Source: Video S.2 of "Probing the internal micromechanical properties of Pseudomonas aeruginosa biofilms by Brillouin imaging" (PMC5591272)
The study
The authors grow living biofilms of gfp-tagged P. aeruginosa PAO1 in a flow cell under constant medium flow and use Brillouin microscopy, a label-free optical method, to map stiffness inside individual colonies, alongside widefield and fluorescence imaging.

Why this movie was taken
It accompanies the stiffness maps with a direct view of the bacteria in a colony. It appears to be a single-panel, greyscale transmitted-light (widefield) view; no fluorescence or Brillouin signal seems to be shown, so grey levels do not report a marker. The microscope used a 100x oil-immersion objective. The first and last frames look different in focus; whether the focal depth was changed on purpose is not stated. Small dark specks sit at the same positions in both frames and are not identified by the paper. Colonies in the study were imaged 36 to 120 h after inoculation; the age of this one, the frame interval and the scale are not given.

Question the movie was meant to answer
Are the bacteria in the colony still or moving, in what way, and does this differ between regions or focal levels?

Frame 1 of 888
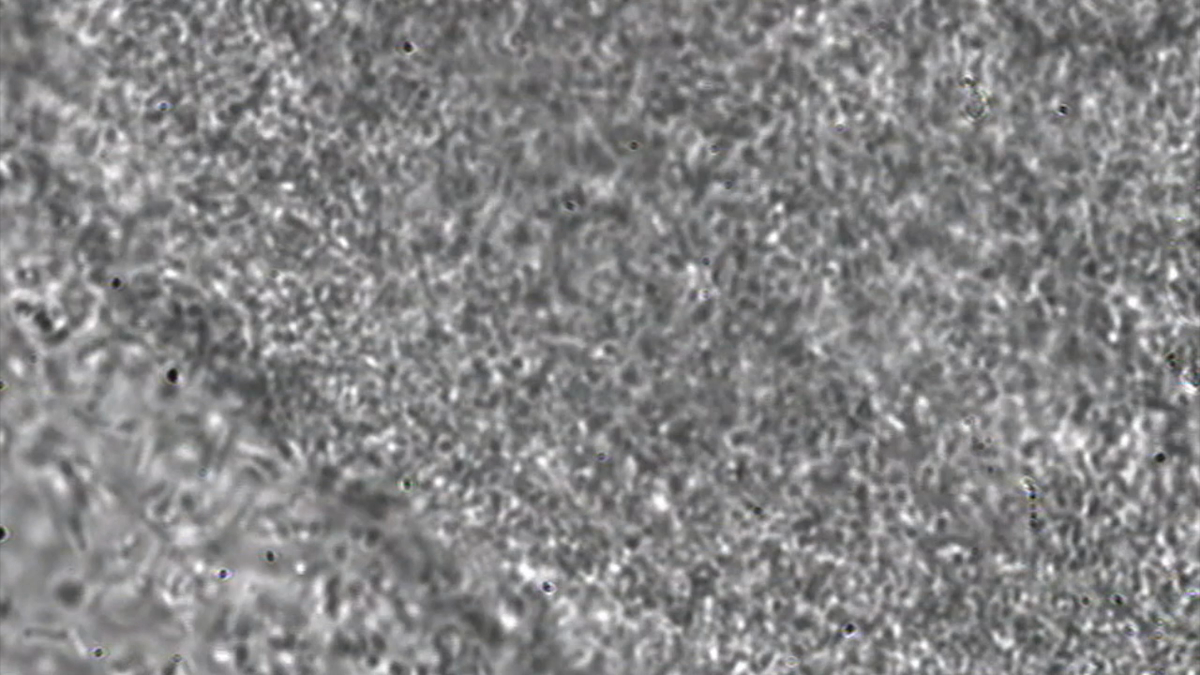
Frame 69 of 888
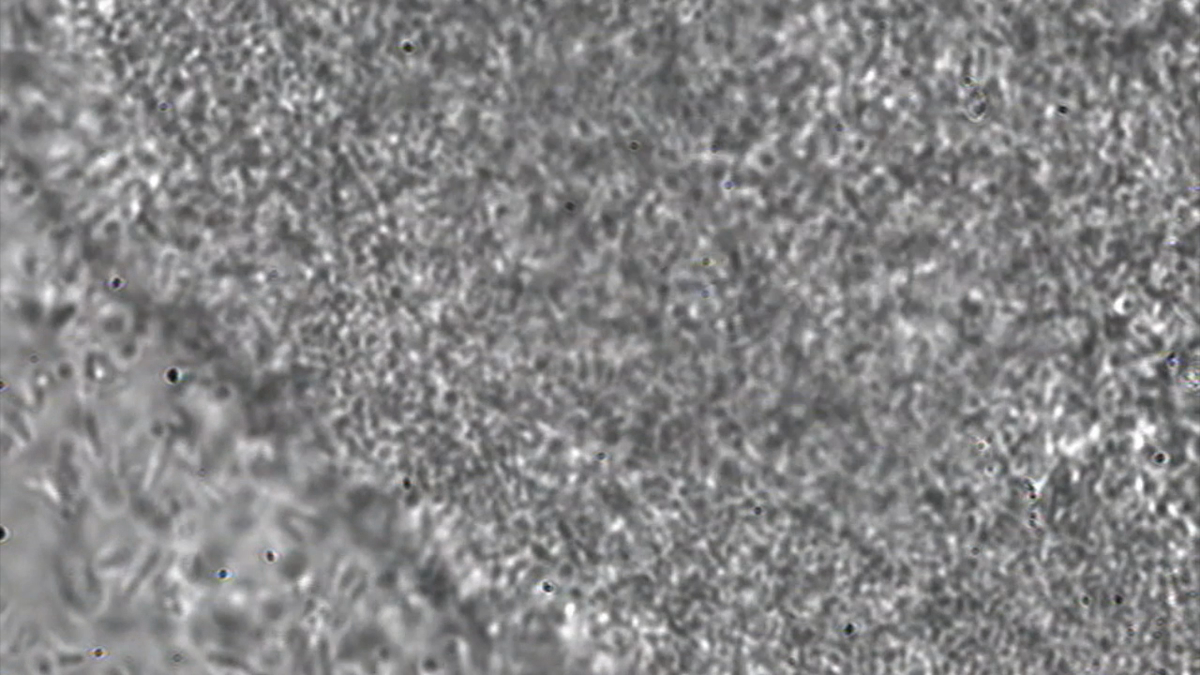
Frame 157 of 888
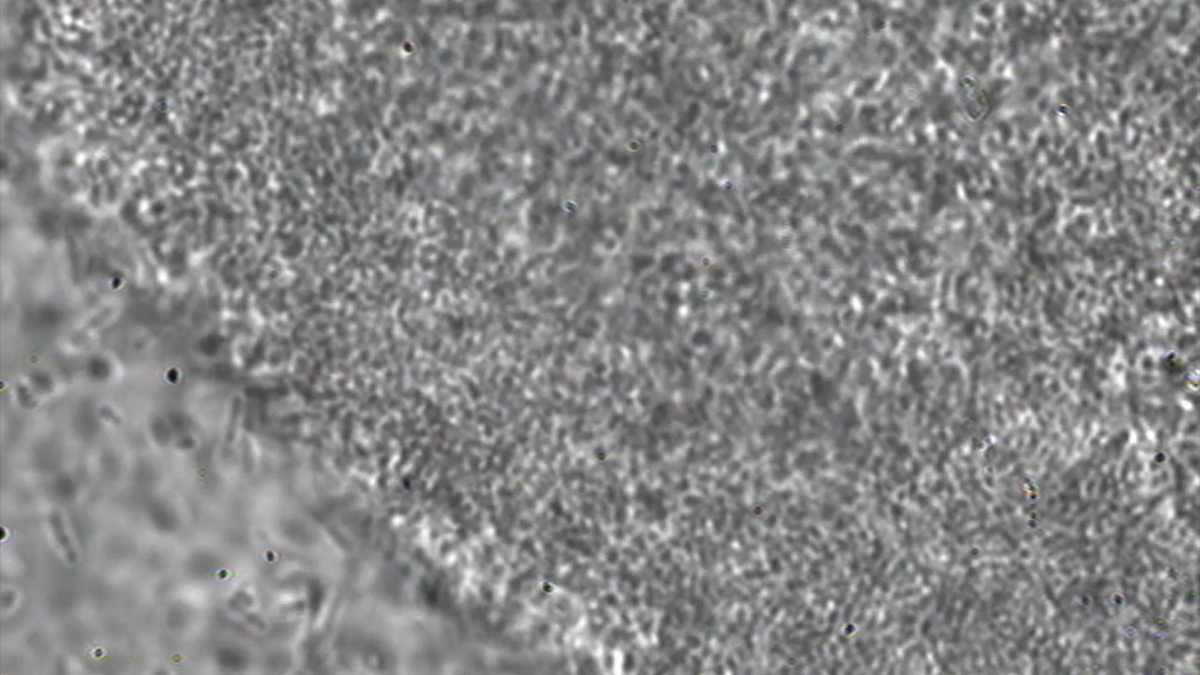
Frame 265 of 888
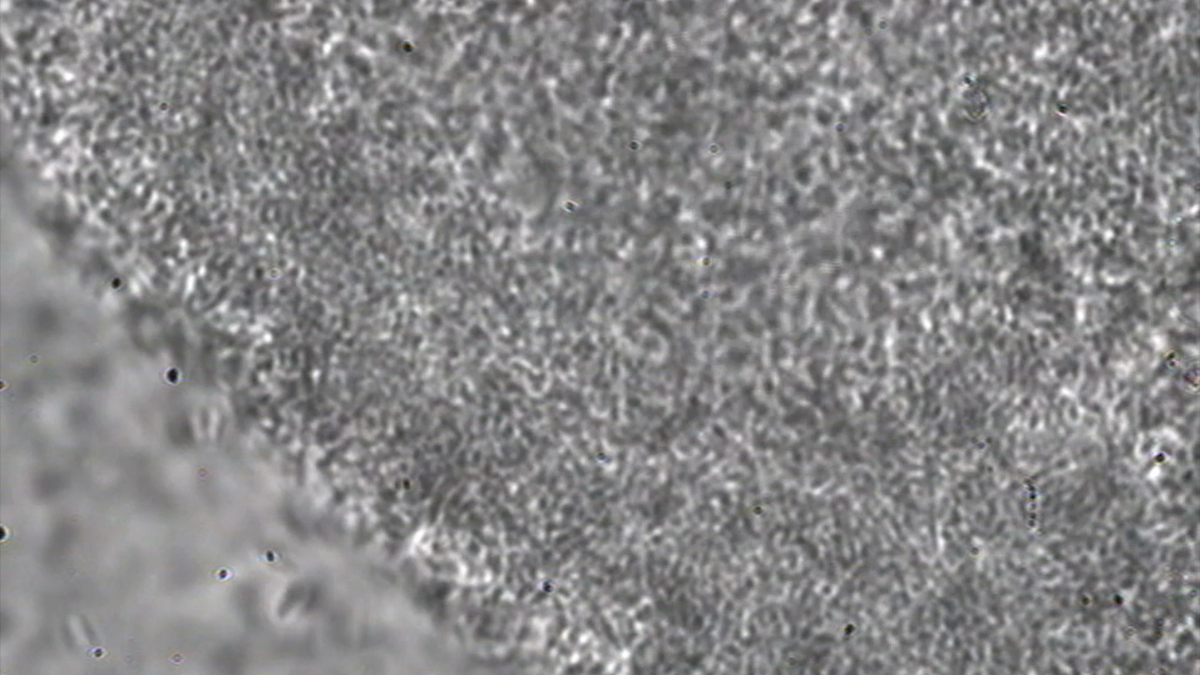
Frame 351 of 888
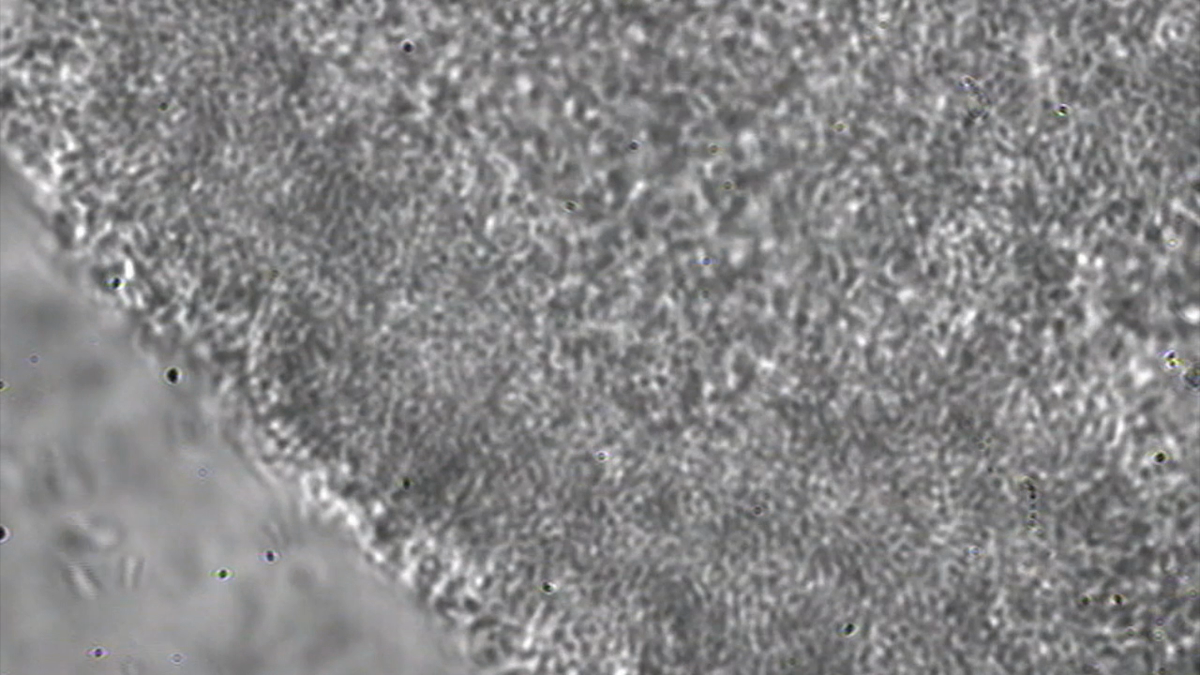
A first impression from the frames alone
Bacteria keep moving in a sharply bounded core surrounded by held cells. Core cells keep rearranging while nearby cells at the same focal setting stay fixed. My notes give a 20-frame correlation of about 0.36 in the core and above 0.9 around it at frames 217-237. The boundary is only a few cells wide and the motion has no shared direction, so focus drift or bulk flow is a poor explanation. Published PAO1 microcolonies have swimming cells in a Psl-poor cavity before dispersal, which is a plausible but untested parallel. The background describes stiffness maps and does not mention an internal mobile compartment. If this region is mechanically distinct, one stiffness value would not describe the colony.

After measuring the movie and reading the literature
Swimming bacteria in a biofilm's pocket, already reported
Deep inside the one bacterial colony filmed, a sharply bounded pocket of cells keeps moving while the cells around it stay put, which the paper's own video legend already says in outline and which an earlier study showed in more detail.

A mature Pseudomonas colony can loosen its middle before its cells leave. The first reader noticed that, deep in this colony, bacteria keep rearranging while neighbours in the same focal plane stay put. That is real, in the one colony filmed. What cannot be tested here is why: there are no single-cell tracks, frame rate, mutants or matrix stain.

The cleanest stretch is a focus pause. Between frames 217 and 237 three surrounding patches shift by no more than 0.1 pixel, and over frames 225-239 the surround varies by 1.1% of its contrast, against 35% in the pocket and 32% in the open medium with its free bacteria. An outline drawn from those frames was then tried on others: from frame 101 to 320, away from the outlining frames, 20 of 20 inside tiles changed more than nearly all of 52 outside tiles, in every block. The boundary is about 50 pixels wide, smoothing included.

Three results narrow the claim. Before about frame 61 the same outline separates only 0 to 10 of 20 tiles, because the pocket there is patchier and shaped differently. The surround's correlation above 0.9 holds only in the pause. The fade above is uneven, with 17 of 20 tiles at frame 361 and none at 401.

Flow and drift are poor accounts: six of six windows show no common direction or turning, while a synthetic rotation is recovered. Flicker from blurred cells over a still layer should spare fine detail; in the pocket fine detail is lost fastest. Blurred cells still contribute, so the exact depth is uncertain. Swimming is the likely cause, but passive jiggling of loose cells is not excluded. Spinning of single cells is not resolved.

None of this is new in kind. The supplement's legend for this movie says it shows "swimming / rotating bacteria inside the colony", and the discussion links such bacteria to soft-centred colonies before dispersal. Figure 2 shows soft centres, so the point that one stiffness value would not describe such a colony is the paper's own. An earlier study of the same strain showed swimming cells in a lower-centre cavity lacking the Psl polysaccharide, inside an immobile wall.

What remains is an outline, a boundary width and a depth range. One lead: the lower part of Figure 2h resembles this colony by eye; if confirmed, motion and stiffness could be compared point by point. The finding is ordinary: confirmed, plausibly read, already reported.

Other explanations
Focus drift or stage motion: rejected for the pause; surround fixed to 0.1 px or less with 1.1% variance. Likelihood 0.02.

Bulk flow through a channel: no common vector or circulation in 6 of 6 windows; velocity memory 0.19 after 2 frames and 0.02 after 4. A channel beyond the field is not excluded. Likelihood 0.03.

Flicker from moving cells above or below over a static focal layer: simulated. Smooth flicker over a fixed layer spares fine texture (fine vs coarse band correlation 0.91 vs 0.59, 0.72 vs 0.27, 0.40 vs 0.10 at three strengths). The core does the opposite in the pause: fine 0.45 and coarse 0.64 at 6 frames, with the surround at 0.98 and 0.99. As the sole cause this is disfavoured, but the simulation used one blur size, and blurred cells do contribute, so the pocket's exact depth is uncertain and the residue at 361-381 may be such flicker. Likelihood 0.06.

Passive jiggling of loose, non-swimming cells in fluid: not separable without a frame rate or mutants; included as the main weakness of 'swimming'. Likelihood 0.04.

Turning of the whole core: not seen. Spinning of single cells is not resolved.

Compression or repeated frames: no near-identical neighbouring kept frames. Likelihood below 0.01.

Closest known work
PMC5591272 (source, opened): same movie; swimming/rotating cells inside already stated and linked to softer centres and dispersal. Left over: only the outline, boundary width and depth range of the mobile zone.

PMC2654510 (opened): nearest independent result. PAO1 microcolonies with swimming cells in a Psl-free lower-centre cavity inside an immobile wall, with time-lapse Videos S2 and S3. Same organism, geometry and motion, plus matrix and live/dead stains; no Brillouin data. It leaves nothing new in kind.

PMC10746223 (not opened, abstract): native dispersion of PAO1 leaves central voids; the end stage.
PMC9273218 (not opened): bacilli swimming in biofilm matrix; different organism and setting.
PMC2705801 (opened for 'motile', 'hollow' and 'swimming', no match).

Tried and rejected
Whole-core rotation or steady vortex: none in 6 of 6 windows, with a synthetic-rotation control.
Drift: rejected by the fixed surround.
Out-of-focus flicker as sole cause: the simulation predicts the opposite order of fine and coarse change.
20-frame correlation as a measure over all of frames 1-300: dropped, since focus travel dominates it.
One fixed outline for all of 1-300: fails before about frame 61 (0-10 of 20 tiles).
Repetition in Video S.1: wrong kind of movie.
Numerical registration of Fig 2h: figure not in the sandbox, printed resolution too low.

